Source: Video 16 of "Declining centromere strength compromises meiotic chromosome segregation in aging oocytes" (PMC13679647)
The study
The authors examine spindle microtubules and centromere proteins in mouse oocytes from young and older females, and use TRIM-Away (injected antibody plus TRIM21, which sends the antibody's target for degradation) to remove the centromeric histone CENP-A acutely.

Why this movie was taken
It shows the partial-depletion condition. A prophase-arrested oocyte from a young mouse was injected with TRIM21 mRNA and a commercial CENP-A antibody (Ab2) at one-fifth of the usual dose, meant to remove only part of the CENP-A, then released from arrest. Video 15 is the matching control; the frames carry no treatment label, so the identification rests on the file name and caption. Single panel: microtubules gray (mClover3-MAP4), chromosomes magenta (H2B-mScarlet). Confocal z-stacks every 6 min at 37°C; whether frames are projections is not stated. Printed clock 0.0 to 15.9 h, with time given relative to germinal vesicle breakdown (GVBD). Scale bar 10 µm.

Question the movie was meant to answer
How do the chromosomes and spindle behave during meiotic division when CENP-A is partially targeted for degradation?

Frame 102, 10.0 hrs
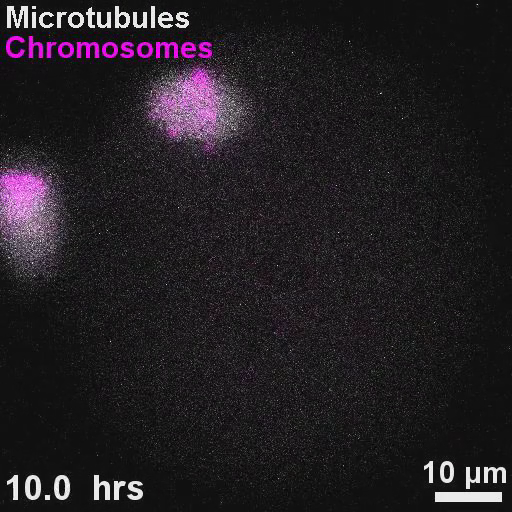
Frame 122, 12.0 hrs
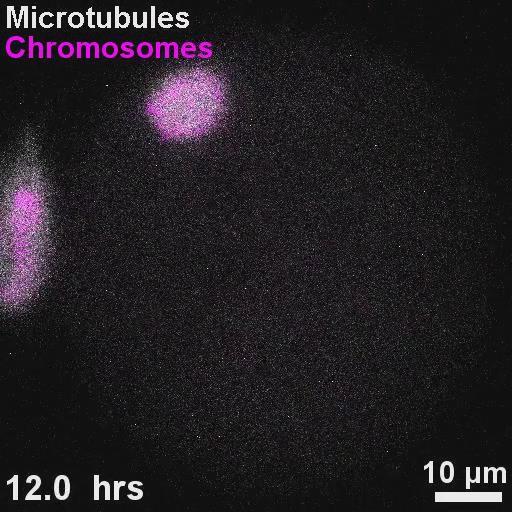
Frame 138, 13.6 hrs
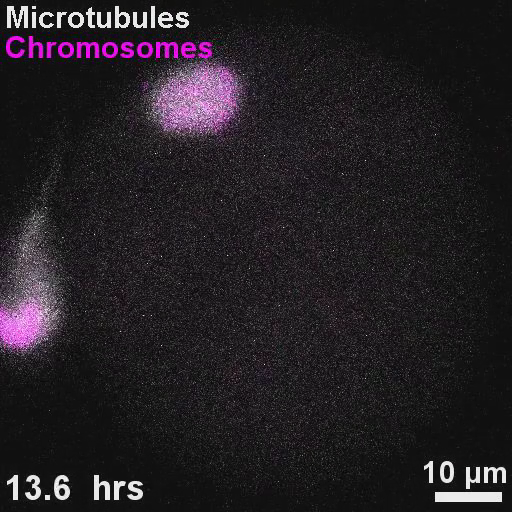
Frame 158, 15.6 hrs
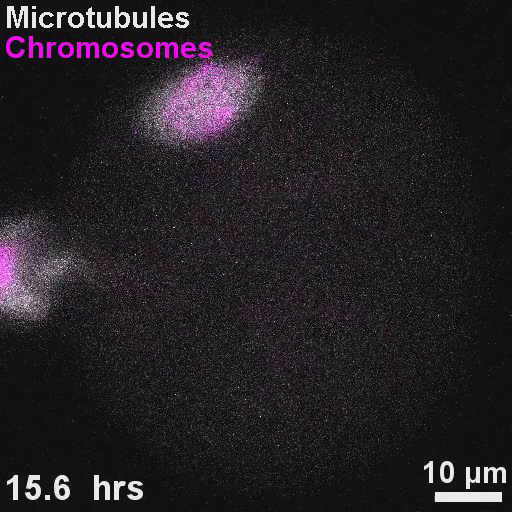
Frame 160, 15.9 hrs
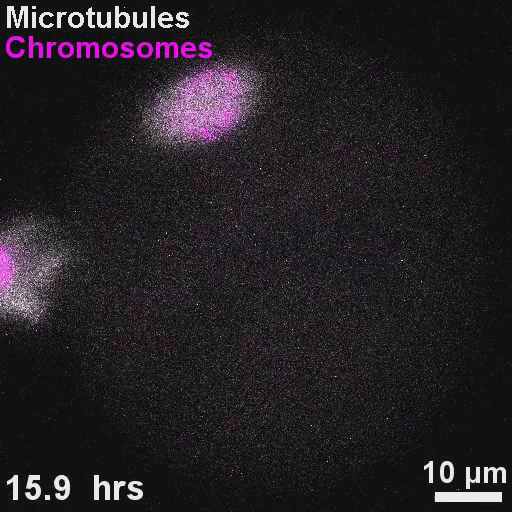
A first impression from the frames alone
Polar body produces a long, thin microtubule process hours after division, which sweeps over the oocyte and then shortens. Seen: MAP4 tapers into a thin tail from about 12.6 h, initially pointing along the oocyte edge toward the division region. At 14.4-14.8 h it extends roughly 15-20 µm beyond the main polar-body MAP4 mass and overlies the oocyte, curves by 15.3 h and shortens by 15.9 h. No earlier explanation accounts for such length. Inference: it may be a stretched remnant of the meiotic midbody bundle, a microtubule-filled membrane process, or a bundle inside a large or flattened polar body that is rotating. The overlap alone does not show that it enters the oocyte.

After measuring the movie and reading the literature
Polar body trails a thin, swinging microtubule tail
In one mouse egg of the six filmed, the microtubules of the cast-off polar body drew out, about three hours after it separated, into a thin tail roughly 10-13 micrometres long that later swung across the image of the egg and disappeared.

What decides the mechanism could not be tested: the file has no membrane label, no z information and no midbody marker, and half the polar body is off-frame. What follows is one event in one of six oocytes.

The first polar body receives half of the anaphase spindle, and in these oocytes its microtubules often stay assembled for hours. In Video 16 the bridge to the egg has separated by about 9 h. The polar body then carries a bright array that, by 11-12 h, tapers at both ends while the chromosomes move from its top to its bottom.

From about 11.7 h the upper taper becomes a thin tail. It persists for some forty frames, stands above background outside and over the egg, and carries no extra chromosome signal. Between 11.5 and 13.6 h the bright array moves 7.5 µm down while the height of the tip changes little, so the tail lengthens from about 6 to 13 µm. The egg itself barely moves. But the tip wanders 5.5 µm sideways, so it trails; it is not firmly fixed. The tail then turns through roughly 110° in about two hours, crosses the image of the egg, curls and is lost by 15.9 h. Over the egg it reaches 8-12 µm beyond the thick array, not 15-20. As it shortens, its total signal falls and it does not brighten, which speaks against simple tilting into depth and for real shortening, unless the projection hides signal.

None of five sister movies shows such a tail, and one of them, Video 15, loses its polar-body microtubules too early to test it. The other four, two of them controls, keep long, tapered, bent or forked arrays. The tail may be an extreme form of that variation. With one oocyte it cannot be tied to CENP-A loss.

I favour, at about even odds, the end of an array inside an elongated polar body, drawn thin as its contents shift. A tip-held membrane tether remains possible at about one in five. A midbody remnant is unlikely, since the tail appears about three hours after the bridge has gone. Entry into the egg rests on overlap alone.

The source paper's passage and legend for this experiment concern chromosomes and timing; no figure image could be opened. The nearest opened paper, on the mouse meiotic midbody (PMC10654508), describes a short remnant at the cleavage site, not a late swinging tail. Only this single case is left as new.

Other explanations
(1) Microtubule-filled membrane tether or retraction process held at the tip, later released: about 0.2, lowered. For: tip height kept relative to the egg; dark on both sides outside the egg; change of direction after 13.7 h. Against: tip wanders 5.5 µm sideways; a polar-body wall could equally hold it; 0 of 5 movies repeat it.
(2) Stretched midbody bundle: about 0.08. For: first points along the egg edge toward the division side. Against: bridge gone by frames 90-92; no thin tail there at frames 100-116; tail emerges about 3 h later. PMC10654508 (passages read) infers abscission by late telophase I.
(3) Withdrawal or disassembly in a degenerating polar body: about 0.14. For: falling tail signal; Video 15 loses polar-body microtubules. Against: main array stays bright to 15.9 h.
(4) Process entering the egg: about 0.03; overlap only, no z.
(5) Artefact: about 0.02; continuous over about 40 frames, egg drift about ±4 px.
Unlisted: about 0.05.

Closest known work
Nearest opened: PMC10654508 (passages read), mouse meiotic midbody, live MKLP1, SiR-tubulin, EB3. Same: microtubules between egg and first polar body, remnant held between them in MII. Different: short structure at the cleavage site with no further observable change; no long late tail in passages read. PMC7760350 (passages read): first polar body tethered through a midbody remnant via PB2 in ascidian and mollusc. Same: lasting tether. Different: about 1 µm structure, not mouse, no microtubule-filled tail. PMC8843819 (abstract opening only): cytokinesis timing in 2-cell mouse embryo. Left as new: one case of a late, thin, lengthening and swinging microtubule tail. All ten searches used; they cover only titles and abstracts of open papers.

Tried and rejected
Came out against me: foreshortening by brightness (tail signal falls, no brightening); a fully stationary tip (wanders 5.5 µm sideways). Rejected: extension from an unmoving base, because the array moves 7.5 µm; whole-egg drift; saturation; continuity with the anaphase midzone. Discarded measures: first segmentation at the egg edge, ridge filter leaking across the egg, fan lengths after frame 150 (only directions used). A CENP-A effect cannot be claimed: n = 1. Faint streaks in the egg cytoplasm at 13-15 h were not pursued.

